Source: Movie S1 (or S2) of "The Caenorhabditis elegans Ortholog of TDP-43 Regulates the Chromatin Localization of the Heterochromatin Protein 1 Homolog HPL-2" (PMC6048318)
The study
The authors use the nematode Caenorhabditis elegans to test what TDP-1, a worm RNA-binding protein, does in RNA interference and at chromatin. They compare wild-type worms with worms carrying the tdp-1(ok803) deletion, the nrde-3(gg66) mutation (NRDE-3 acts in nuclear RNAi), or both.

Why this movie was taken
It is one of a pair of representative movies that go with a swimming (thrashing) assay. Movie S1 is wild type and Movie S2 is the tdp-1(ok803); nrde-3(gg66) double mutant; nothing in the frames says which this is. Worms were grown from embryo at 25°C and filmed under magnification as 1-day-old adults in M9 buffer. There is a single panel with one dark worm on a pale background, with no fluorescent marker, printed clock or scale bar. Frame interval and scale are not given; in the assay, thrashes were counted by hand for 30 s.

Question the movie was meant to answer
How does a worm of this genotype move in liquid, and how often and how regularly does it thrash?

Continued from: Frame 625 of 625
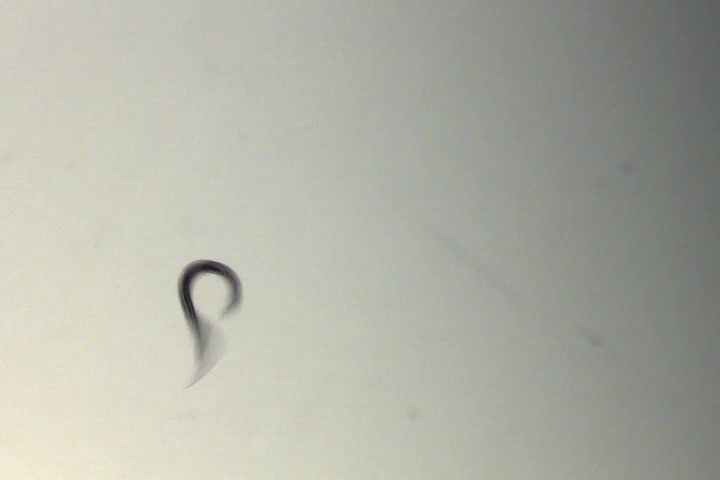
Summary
An adult C. elegans swims by alternately contracting dorsal and ventral body-wall muscle against a pressurised body and elastic cuticle. From other work, cholinergic neurons excite one side while GABAergic neurons relax the other, and stretch feedback helps pass each bend along the body. Here bends start at one end throughout. Its pale tip region and dark band fit pharynx and intestine, so the worm probably swims head first all along. Up to about frame 180 it alternated every 20-26 frames, closing nearly into a ring on one side and usually bending less on the other. It held coils around 183-189, 231-243 and 265-267, then alternated more evenly in about 18 frames per cycle from 303 to 359 and swam out of view. It was fully out of sight only briefly, around 437, and returned head first, closing one brief ring around 482. Cycles took 16-17 frames to 529 and about 22 frames to 563. Coils followed around 577-591 and 613-623. Every coil released, and no lasting paralysis appeared.

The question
The movie largely answers. It shows vigorous two-sided thrashing, with bends passing from one end to the other, and about 26 cycles between frames 12 and 603, a mean near 23 frames per cycle. Ordinary cycles took roughly 16-26 frames, while those containing long coils stretched to 30-44. If the file plays at 25-30 frames per second, the mean is about 1.1-1.3 cycles per second, or some 66-79 thrashes in 30 s, counting each side-to-side movement. Healthy wild-type worms elsewhere exceed four thrashes per second (PMC2729753). The true rate is not settled, because the frame interval is not given. The other movie of the pair shows a worm cycling about every 52 file frames, less than half as often if the file rates match, with little travel. The movie legend gives the double mutant movement defects, so this faster worm is probably the wild type, though the frames do not say so.

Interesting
First, coils recur between well-ordered bouts, but the companion worm also coils, so coiling alone does not mark genotype. Coils probably reflect turning or a late dorsal-ventral switch. I am confident that they occur and delay single cycles, but not why. Counting coils blind in many worms of all four genotypes, with calcium imaging of dorsal and ventral muscle, would help.

Second, the side bias is not fixed. The ring-forming side dominated early, the opposite side bent deeper from 303 to 359, and both matched near 540-557. A permanent one-sided defect is therefore unlikely. Confidence is good before the worm left view and moderate afterwards, since it could have rolled over.

Third, the worm advanced about a fifth to a quarter of a body length per cycle while bending without overlapping coils, but moved little during coiled stretches. Thrash counts alone could miss this. Confidence is moderate, since buffer drift could contribute. Tracking midline and speed alongside drifting beads, at a known frame rate, would test it.

